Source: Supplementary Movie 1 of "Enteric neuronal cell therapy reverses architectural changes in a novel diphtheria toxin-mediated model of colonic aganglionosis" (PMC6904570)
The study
The authors make mice whose neural crest-derived cells, including enteric neurons and glia, carry the diphtheria toxin (DT) receptor (Wnt1-iDTR). They inject DT locally into the wall of the mid-colon to remove the enteric nervous system there, and study the gut afterwards, with and without transplanted enteric neural crest-derived cells.

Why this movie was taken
It is the control recording for the colonic motility tests. The colon comes from a Cre-negative littermate (Wnt1-Cre−;R26-iDTR, no DT receptor expression) one month after DT injection; the mice were injected at 3 months of age with 4 µl of 1 µg/ml DT in India ink. The whole excised colon, containing its natural pellets, is pinned at its oral and anal ends in a bath of oxygenated Krebs solution at about 36.5 °C and filmed in greyscale. There is no fluorescent marker; the colon appears dark on a bright background. Single panel, with a centimetre ruler below. Playback is accelerated 16-fold; no clock is printed. Which end is oral is not stated.

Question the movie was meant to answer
What contractile movements, if any, does the control colon make, where along its length, how often, and do they travel?

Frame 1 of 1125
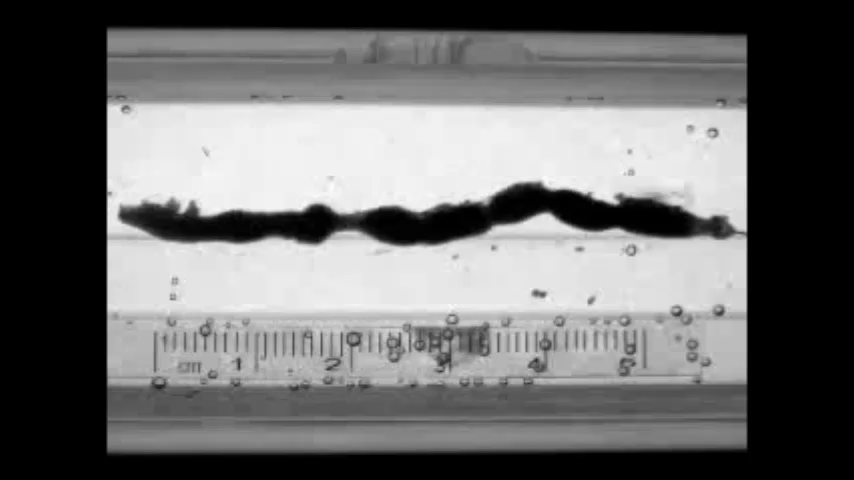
This colon is a muscular tube that carries its own control circuit. Circular muscle narrows the lumen and longitudinal muscle shortens the wall. Interstitial cells of Cajal help pace both, and between the layers lies the myenteric plexus of enteric neurons and glia. In mouse colon generally, a pellet excites cholinergic motor neurons that contract the muscle behind it while inhibitory neurons relax the muscle ahead (PMC7040375). Cut off from brain and spinal cord, the organ can still generate propagating contractions, which in other isolated mouse colons start at the proximal end (PMC4021129). Without Cre these cells lack the DT receptor, so the injected toxin should have spared them, and the recording asks what an innervated colon does by itself.

At the start, the colon is loaded: about 6 cm of wall is held open over its contents, mostly 2–4 mm wide, with shallow indentations that probably mark boundaries between pellets. Near the 2 cm mark the tube narrows to about 1.4 mm, either a contracted ring or an empty, relaxed stretch between pellets; a still cannot separate them. The bend near 4 cm probably reflects slack between the pins or adjoining pellets. The silhouette shows outer diameter only, and neither direction of travel nor rhythm can be read yet.

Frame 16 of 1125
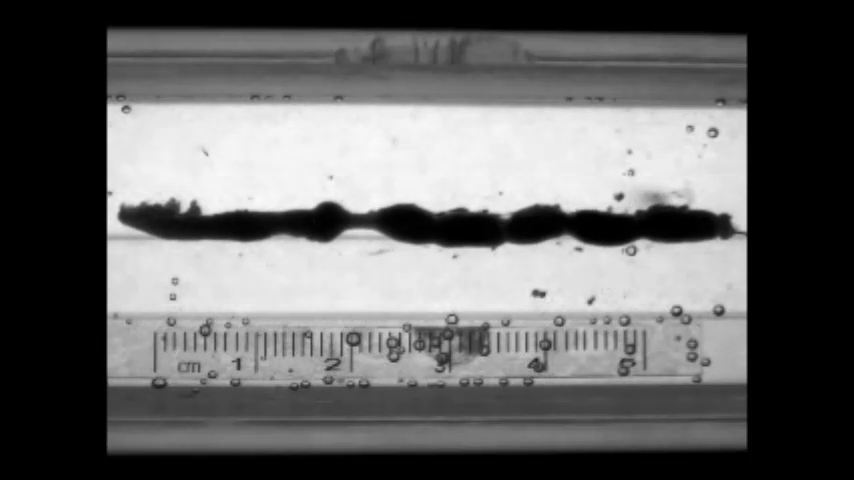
The colon is shortening along its length. The pins hold both ends almost still, yet the bend near 4 cm flattens steadily and the end-to-end path loses about 0.4 mm, so the wall has lost slack. Active longitudinal muscle, probably driven by myenteric excitatory neurons, explains this best; passive settling is less likely because the displacement is coordinated.

The pellets beyond the narrow segment move together by about 2 mm toward the 5 cm end, where the bare terminal stretch almost disappears. The wall just on the other side of the narrow segment follows by about 1 mm, while the first centimetre hardly moves, and the narrow segment lengthens slightly. This gradient suggests the pull is strongest near the 5 cm end, although pellets sliding into that end could add to it.

Five loaded bulges with sharper clefts now stand in line. The narrow segment stays tight but shifts with its neighbours, so no circular contraction has clearly travelled along the wall, and the oral–anal direction remains open.

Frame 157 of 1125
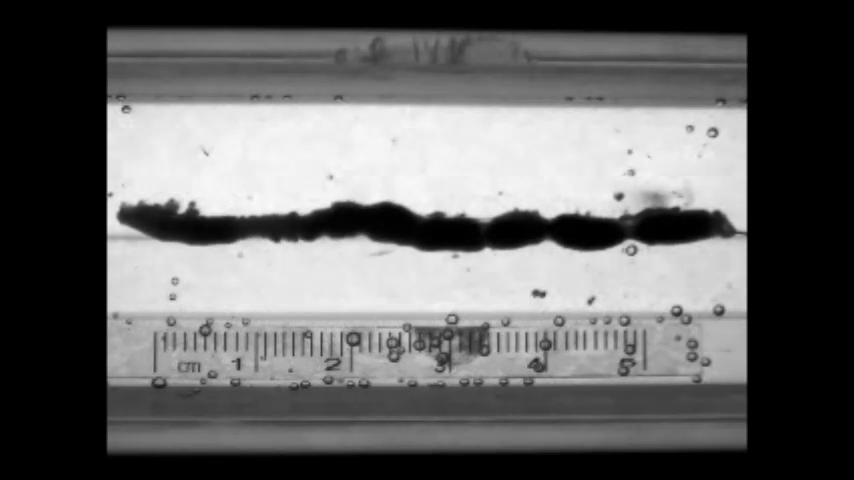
The colon now makes its first circular contraction, and it travels. For most of the interval the wall eases back: after a small further advance, the middle pellets drift about 2 mm toward the 0 cm end and the cleft before the last pellet widens, fitting relaxing longitudinal muscle. The wall between 0.6 and 1 cm then swells slightly and, near frame 121, circular muscle narrows it there. The pinch squeezes the wall at 1 cm from nearly 3 mm to 1.7 mm and moves to about 1.6 cm within some 30 frames, leaving ruffled wall behind. Its contents pass ahead of it, and the narrow segment near 2 cm fills from about 1.5 to over 3 mm.

The narrow segment was therefore distensible, either empty or a ring that relaxed. Enteric motor neurons probably drive this pairing, with excitation behind the contents and inhibition ahead, but pressure alone could open a slack stretch, and a muscle-generated contraction is not excluded. As the ring forms, the distant middle pellets twitch about 1 mm toward the 5 cm end and return, so the far half is affected almost at once, by nerve signals or by mechanical coupling.

The wall behind the ring stays narrow while its front moves on. In other rodent colons, neurally driven long-distance contractions do the same (PMC7040375). If this push is anal-ward, the 0 cm end is oral, but one event cannot settle that.

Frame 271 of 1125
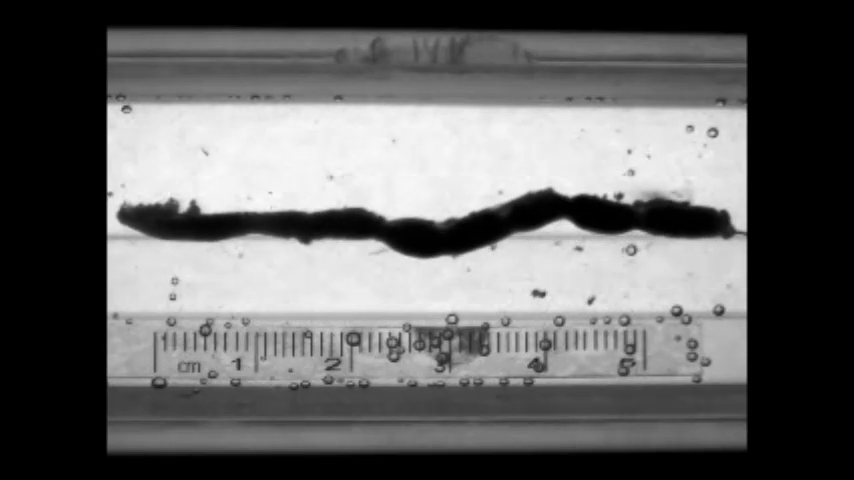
The colon holds its circular contraction for a time, then renews it and drives the contents on. The tight front reaches about 1.7 cm and waits. A second constriction closes briefly near 2.2 cm ahead of it, trapping some contents between the two. Near frame 223 circular muscle tightens again just behind these trapped contents, to about 2 mm, and rounds them into a steep bulge near 2 cm. Around frames 251–257 the front sweeps to about 2 cm and the contents pass quickly into the pellet column near 2.6 cm. This ring therefore pauses, but is renewed rather than finished.

The pellets beyond respond afterwards. The column bows by about 2 mm near 2.8 cm, then the middle pellets shift about 1.5 mm toward the 5 cm end, the cleft before the last pellet narrows and an arch rises near 4 cm. Because the circular push comes first and the path between the pins lengthens slightly, pushing from behind probably buckled the column; local longitudinal shortening near the 5 cm end may add to it.

By the end the wall near 1.8–2 cm has reopened to almost 3 mm, suggesting circular relaxation and some backflow. Stretch by the trapped contents probably re-excited the myenteric circuit, though muscle pacing remains possible; polarity remains unproven.

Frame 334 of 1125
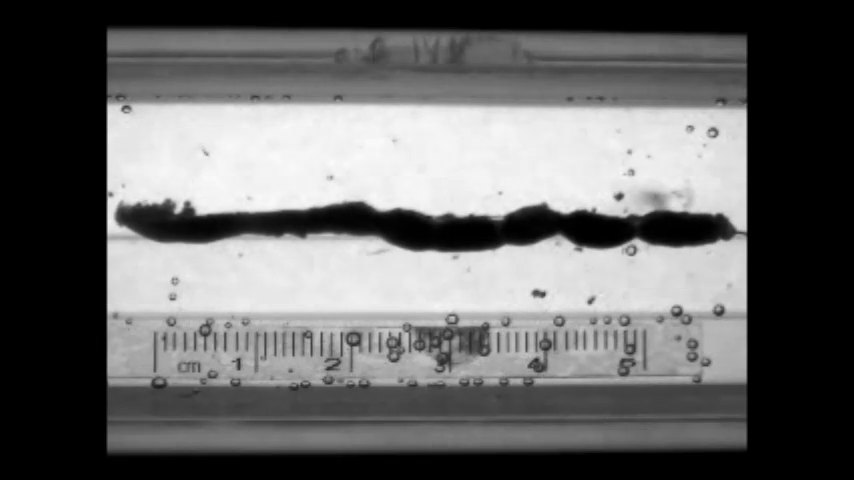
The colon takes up the slack from the last push, and its bowed middle straightens without any pellet being carried along. The middle pellets first settle back by almost 1 mm toward the 0 cm end, and the cleft before the last pellet reopens, so the shortening there has probably eased. The arch near 4 cm then steepens and persists until it flattens quickly late in the interval, along with a forward shift of about 1 mm that mostly reverses. With the ends pinned, a straighter path means a shorter loaded wall, so a brief longitudinal contraction is likely, although unbuckling as the load eases is possible.

The wall between 1 and 1.8 cm stays narrow and the contents just beyond it hardly advance, so circular muscle holds some tone but sends out no new ring. A pale strip bridging the cleft near 3.5 cm is probably wall or mesentery spanning a gap between pellets, so that cleft need not be a contracted ring. The small, reversing shifts look like recurrent local activity; whether neurons or muscle pacing drives them cannot be told from the silhouette.

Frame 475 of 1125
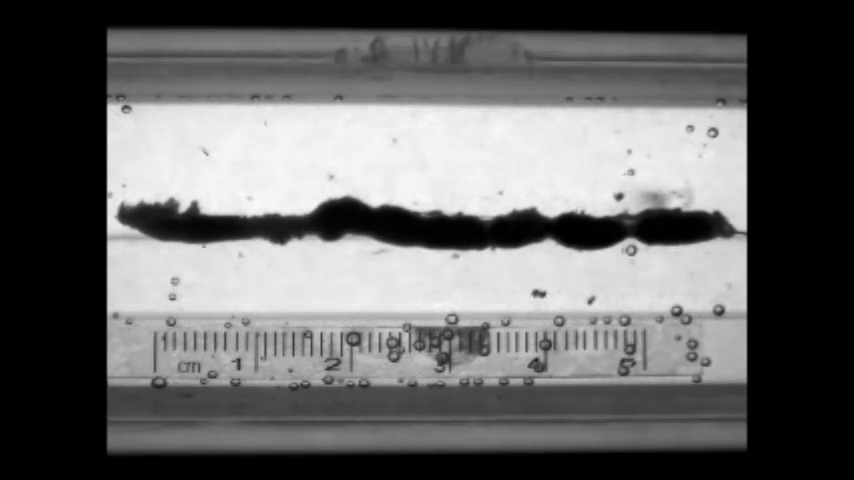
The colon launches a second travelling circular contraction from the same place as the first. Early on its pellet-filled half arches up by about 1.7 mm near 4.2 cm and settles again within about 20 frames, while the wall near the 0 cm end stays quiet. That wall then fills slightly, from about 0.6 to 1.8 cm. Near frames 411–421 circular muscle pinches between 0.6 and 1 cm, down to about 1.7 mm, and the ring moves steadily to about 1.2, 1.4 and then 1.6 cm, gathering contents into a steep, rounded bulge near 1.8–1.9 cm. A small tag on the wall ends up behind the front, so new muscle is probably being recruited rather than one fixed ring being dragged along.

Stretch of the refilled wall probably triggered the myenteric circuit, with excitation behind the contents and less resistance ahead, although muscle pacing remains possible. As at the first onset, the middle pellets twitch about 1 mm toward the 5 cm end and return, so the start of the ring is again felt far away. They end about 1 mm nearer the 0 cm end, and the last cleft is wider, fitting longitudinal relaxation.

This contraction arises in the same region and heads the same way as the first, making the 0 cm end more likely oral.

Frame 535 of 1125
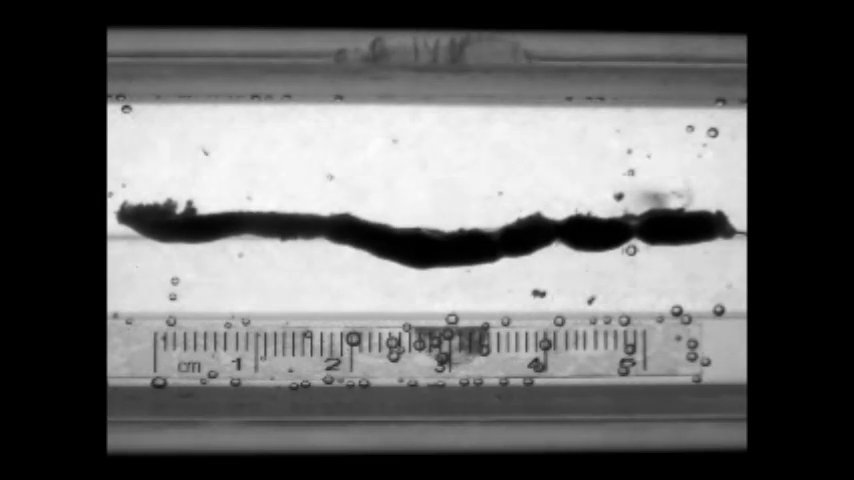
The colon's second circular contraction keeps travelling, pushes its contents into the pellet column, then lets go. The tight front creeps from about 1.6 to 1.8 cm with the steep bulge ahead of it, then advances to 2–2.2 cm by frame 525, giving this event about 1.2 cm of travel from its start. As the front speeds up, the bulge joins the column near 2.6 cm, which bows by about 2 mm near 3 cm, while the pellets beyond shift almost 1 mm toward the 5 cm end and the last cleft narrows. Contents were probably driven forward against pellets that resist moving, so the column buckled; longitudinal shortening near the 5 cm end may add to the shift.

Late on, the wall from 1.4 to 2.1 cm becomes smoother and wider, so circular muscle has probably relaxed and some contents may have slipped back.

The first ring ended at about the same place, but only after a pause, whereas this one runs almost without stopping. The repeated sequence of gathering, push and release favours a recurring motor pattern, probably coordinated by myenteric neurons, though no pellet has been expelled.

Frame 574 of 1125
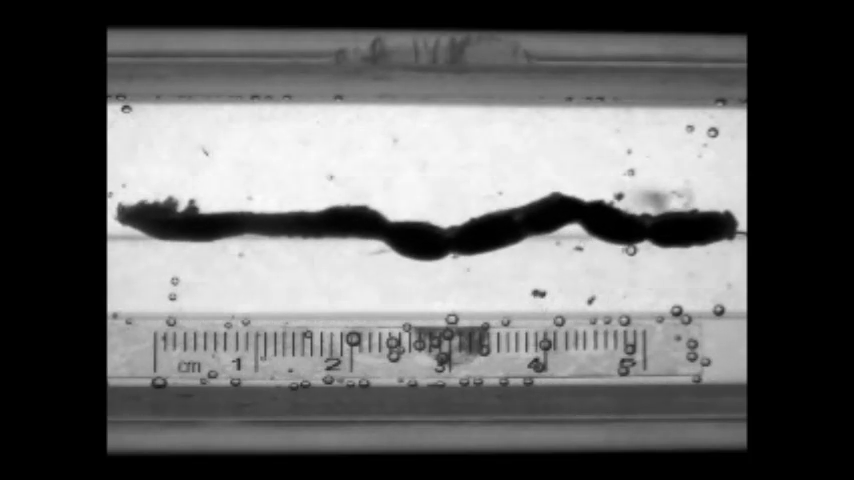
The colon redistributes its load after the ring rather than starting another. The wall from about 1.7 to 2.2 cm widens again to about 3 mm, fitting circular relaxation and some backward slip, while the wall just beyond it narrows to roughly 2.2 mm near 2.3–2.4 cm. Circular tone there may hold part of the load ahead, although a boundary between pellets would look similar.

Beyond it, the middle pellets step about 1.5 mm toward the 5 cm end, then shift slightly further as the line folds into a zigzag. The arch near 4.2 cm steepens by about 2 mm, and the last pellet moves about 1 mm until the bare terminal stretch nearly disappears. With the ends pinned, the path between them grows by about 0.6 mm. Shortening of longitudinal muscle alone cannot lengthen it, so the pushed contents have probably stretched or crowded this half until it buckled; local shortening near the 5 cm end may still draw pellets in.

A new cleft deepens near 3 cm, separating contents that had looked continuous. It forms where the line bends, so it is probably a hinge between pellets, but local circular contraction is possible. The travelling contraction has not been seen to cross this pellet-filled half.

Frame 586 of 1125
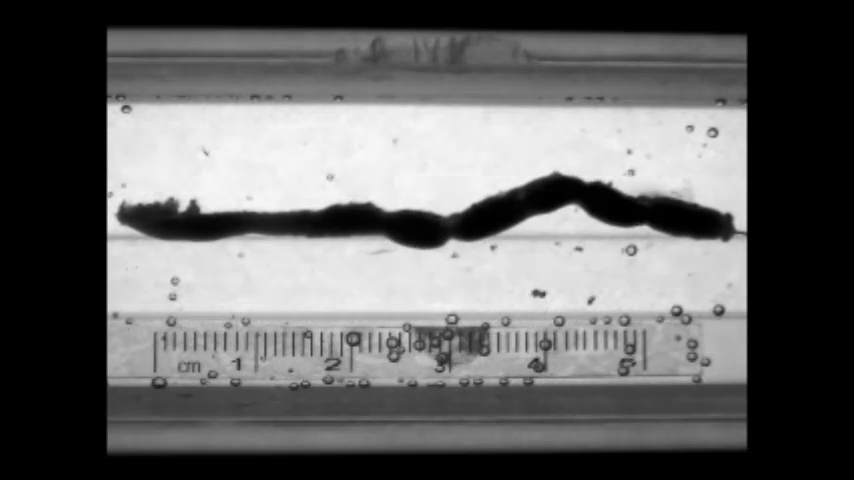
The colon swings its loaded half sideways in one quick movement without moving its contents along the lumen. The arch near 4.2 cm rises by about 2 mm, mostly at the start of the interval, and then holds. The pellet near 2.7 cm lifts by about 1 mm, and the last pellet tilts as its inner end rises while the pinned end is drawn in only slightly. The arch's peak and the clefts near 3 and 5 cm stay at almost the same positions along the ruler, so this is not propulsion.

Longitudinal muscle probably shortened unevenly around the circumference or at the 5 cm end, loading the pellet chain until it pivoted at its joints. Passive rolling or release of stored bending is also possible, and the outline cannot tell these apart.

The cleft near 3 cm persists without travelling, which favours a boundary between pellets over a moving ring. The wall from 1 to 2 cm barely changes, so no new circular contraction has begun there.

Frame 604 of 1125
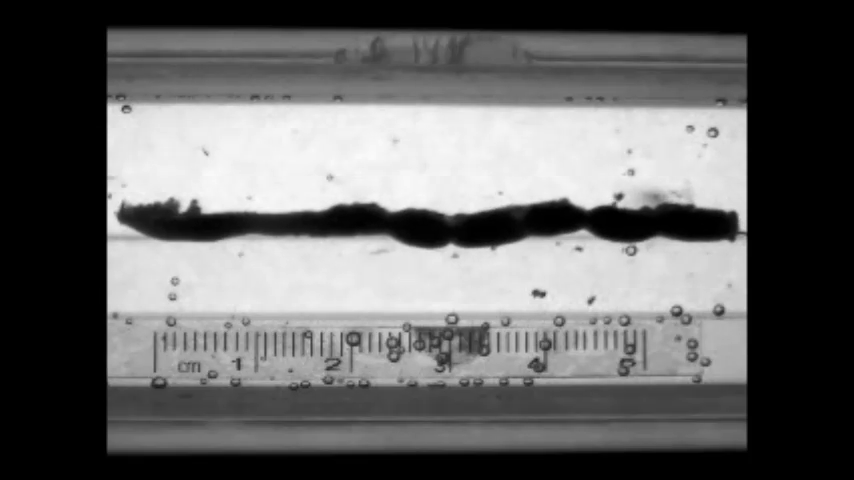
The colon unfolds its loaded half, reversing the sideways swing, and no ring drives the movement. The arch near 4.2 cm sinks slightly at first, then drops quickly late in the interval, by over 2 mm in all. The pellets beyond it slide about 1 mm toward the 5 cm end, and the pinned end moves outward by about 0.5 mm.

The path between the two ends becomes about 0.5 mm shorter even though the pinned end moves out. The fold therefore gives up more length than the end takes up. Release of the load that had buckled the chain would do this, and so would longitudinal muscle taking up slack; relaxation near the 5 cm end could explain the outward drift. The outline cannot separate them.

The cleft near 3 cm stays put, again like a joint between pellets. The wall from 1 to 2 cm remains quiet, so no third circular contraction has started.

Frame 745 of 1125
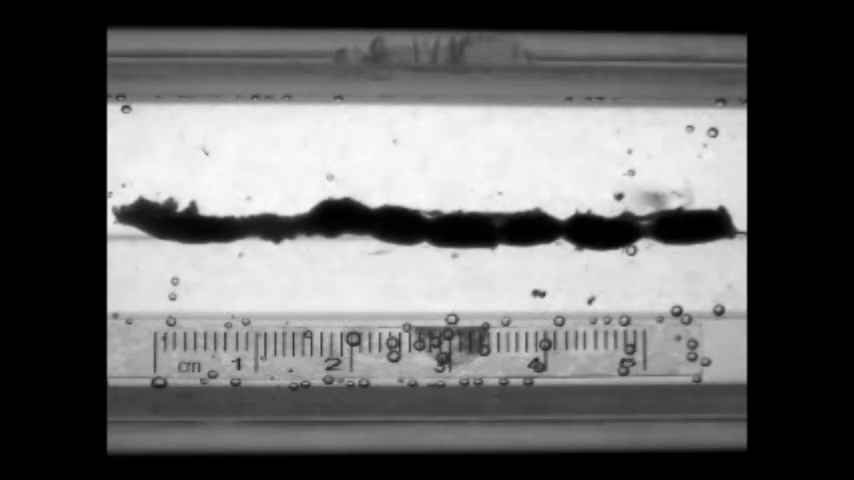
The colon starts a third circular contraction from the same place as the first two. The wall near 1 cm stays quiet for most of the interval, swells slightly up to about frame 699, then pinches between 0.6 and 1 cm to about 1.7 mm. By the end the tight, ruffled zone reaches about 1.6 cm, gathering contents into a steep bulge near 1.8 cm. Site, direction and sequence all match, and the starts are evenly spaced, about 290 frames apart. A recurring motor pattern is therefore more likely than chance twitches, probably triggered by the myenteric circuit, though a muscle pacemaker could also fix the site.

Before that, the arch near 4.2 cm finishes flattening as the pinned end briefly moves out by about 1 mm and returns. The middle pellets then slide about 2.5 mm toward the 0 cm end, mostly early on, fitting longitudinal relaxation. The last pellet moves back with them at first, then lags, so the cleft beside it opens onto thin, partly translucent wall, probably an empty stretch between pellets.

This backward slip and local swelling precede the new ring, so refilling could help trigger it, but cause is unproven. For the third time the pellet-filled half twitches by almost 1 mm as the pinch begins, suggesting that the two halves are coupled.

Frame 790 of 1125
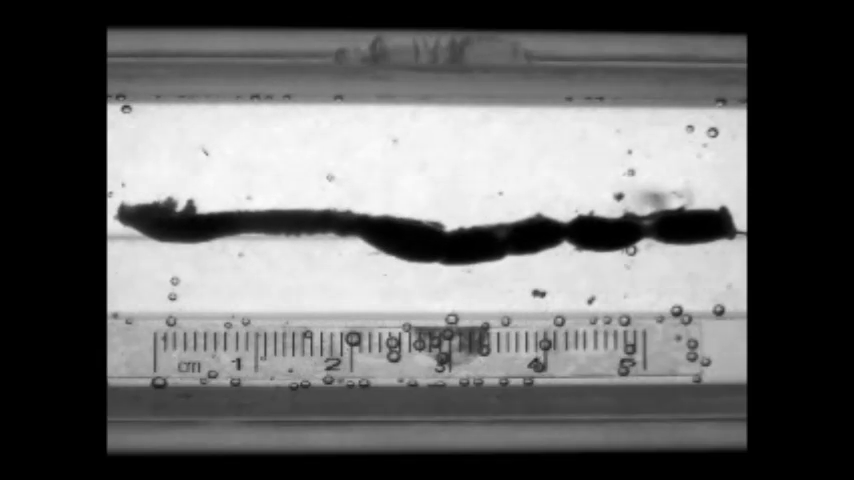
The colon's third circular contraction travels steadily into the pellet column. The tight front advances from about 1.6 to 2.1–2.2 cm, for a total run of about 1.3 cm, while the steep bulge ahead moves from 1.8 to about 2.6 cm and merges with the column. Late on, the ruffled wall behind becomes smooth, though still narrow, so circular muscle there keeps its tone. A wall that stays narrow behind a moving front is typical of the neurally driven long-distance contractions described in other rodent colons (PMC7040375).

The push fades along the column: the boundary near 2.8 cm shifts a little over 1 mm toward the 5 cm end, while the cleft near 4.2 cm ends only about 0.5 mm further and the last pellet hardly gains. The column bows by nearly 2 mm near 3 cm. Force from behind explains this gradient best. One brief twitch near frame 779 moves the whole pellet-filled half by about 1 mm and reverses, so some longitudinal activity is also present there.

The front again slows where the packed pellets begin, which suggests either resistance from the pellets or a limit to local excitation. Repetition strengthens a patterned, probably neurally coordinated rhythm and a 0 cm oral end, but proves neither.

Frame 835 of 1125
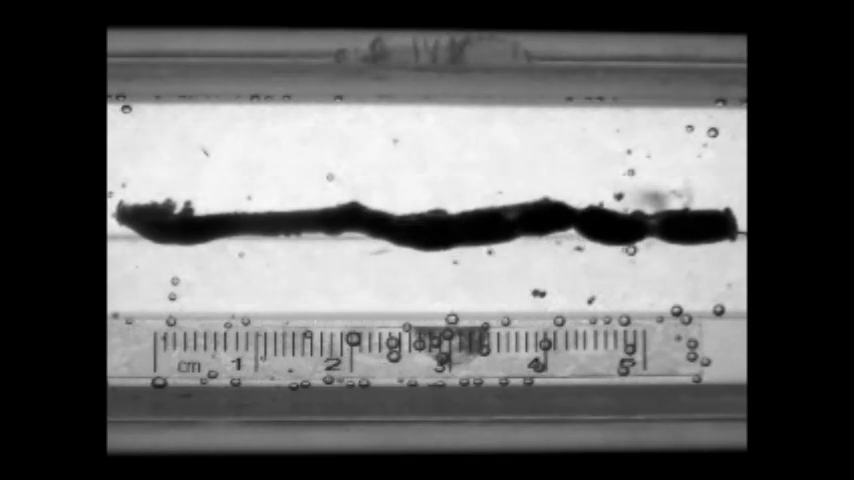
The colon flexes its loaded half repeatedly while the emptied stretch behind it grows a little longer. After the bow near 3 cm straightens and an arch rises briefly near 4.2 cm, the bow sags three more times, near frames 809, 819 and 829, each deeper than the last and by up to 2–3 mm. It then lifts quickly at the end as the pellet near 4.1 cm rises. Sags roughly 10 frames apart suggest rhythmic activity in the wall, either clustered neural drive or a muscle rhythm paced by interstitial cells of Cajal; the silhouette cannot say which.

The wall from 1 to 1.6 cm stays narrow, so circular tone persists, whereas near 1.8–2 cm it widens from about 2.2 to 2.7 mm, fitting early relaxation or backflow. Beyond that, near 2.4 cm, the wall narrows from over 3.5 to about 2.5 mm as its contents move on, so the third push has not simply stopped. When the bow is deepest the path between the pins is longer, so the chain is being buckled or stretched rather than simply shortened; a push from behind fits, but rolling or stored bending could contribute.

The middle pellets end almost 1 mm nearer the 5 cm end, the last gap narrows slightly, and the last pellet hardly moves. This small gain is not expulsion, and the packed pellets still seem to resist transport.

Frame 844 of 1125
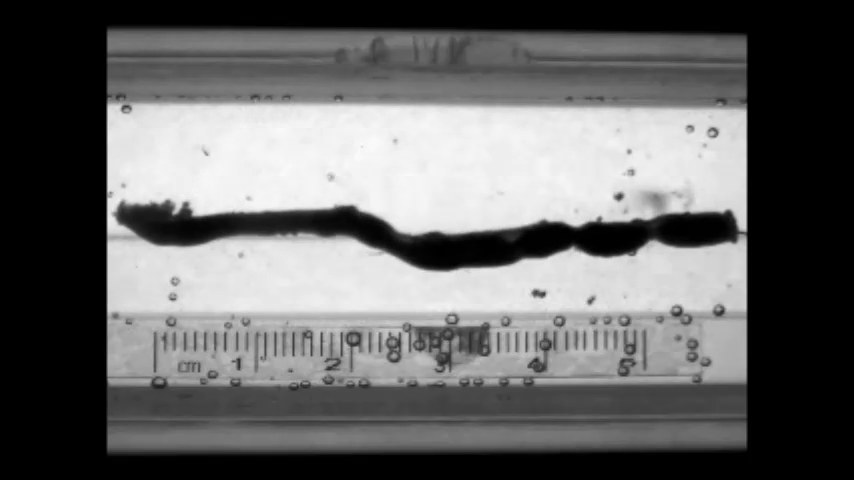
The colon swings its loaded half sideways again, continuing the same run of flexes, and the pellets gain no ground. The arch near 4.1 cm first rises by almost 1 mm, then falls past its starting point by about 2 mm, and the bow near 3 cm follows late and fast, deepening by about 2 mm. The last two pellets tilt with it. The clefts near 4.3 and 5 cm and a small wall tag near 3 cm keep their places along the ruler, so the chain pivots rather than propels.

The wall between 1 and 2 cm barely changes width. The oblique stretch beyond it steepens and thins, from just over 3 to about 2.6 mm near 2.6 cm. Circular muscle may be closing on the emptied stretch, so the third push could be creeping on, or the swing may simply be stretching this hinge. The end-to-end path grows slightly, which argues against net shortening. Uneven longitudinal contraction around the circumference could flex the chain, but a push from behind, rolling or release of stored bending fits as well.

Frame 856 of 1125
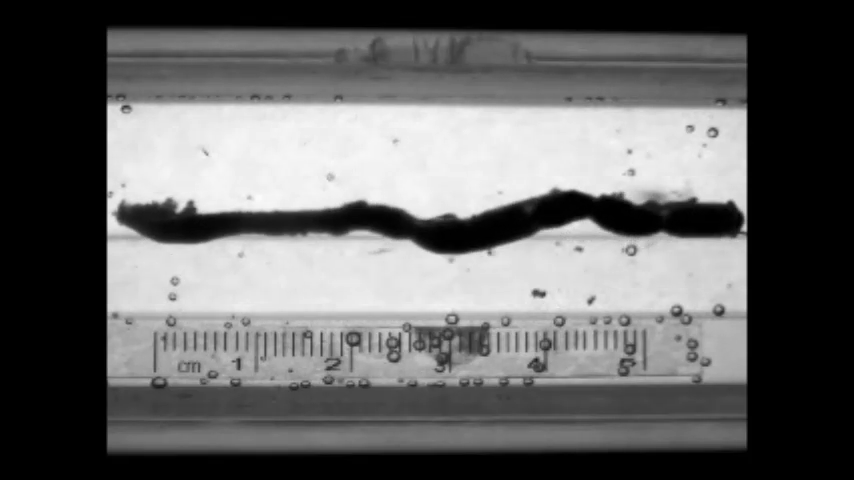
The colon reverses the sideways swing, and at the end of this interval its pellet chain also steps toward the 5 cm end. The arch near 4.1 cm lifts gradually, then jumps, rising almost 3 mm in all. With that jump the middle pellets and a pale patch between them shift about 1.5–2 mm along the ruler, the gap before the last pellet nearly closes, and the pinned end moves out by about 0.5 mm.

The wall behind the shoulder stays narrow without a new ring forming, and the emptied stretch now extends to about 2.6 cm, where the diameter falls to about 2.3 mm. Contents have therefore left the wall that the third ring approached. The path between the pins lengthens by about 0.6 mm and the pinned end moves outward, both against simple shortening of the pellet-filled wall. A push along the column that folds and advances it fits better, though local longitudinal shortening between the middle and last pellets may help draw the chain together.

This step resembles the earlier shifts that followed a ring, but nothing is expelled, and residual circular tone may help hold the gain.

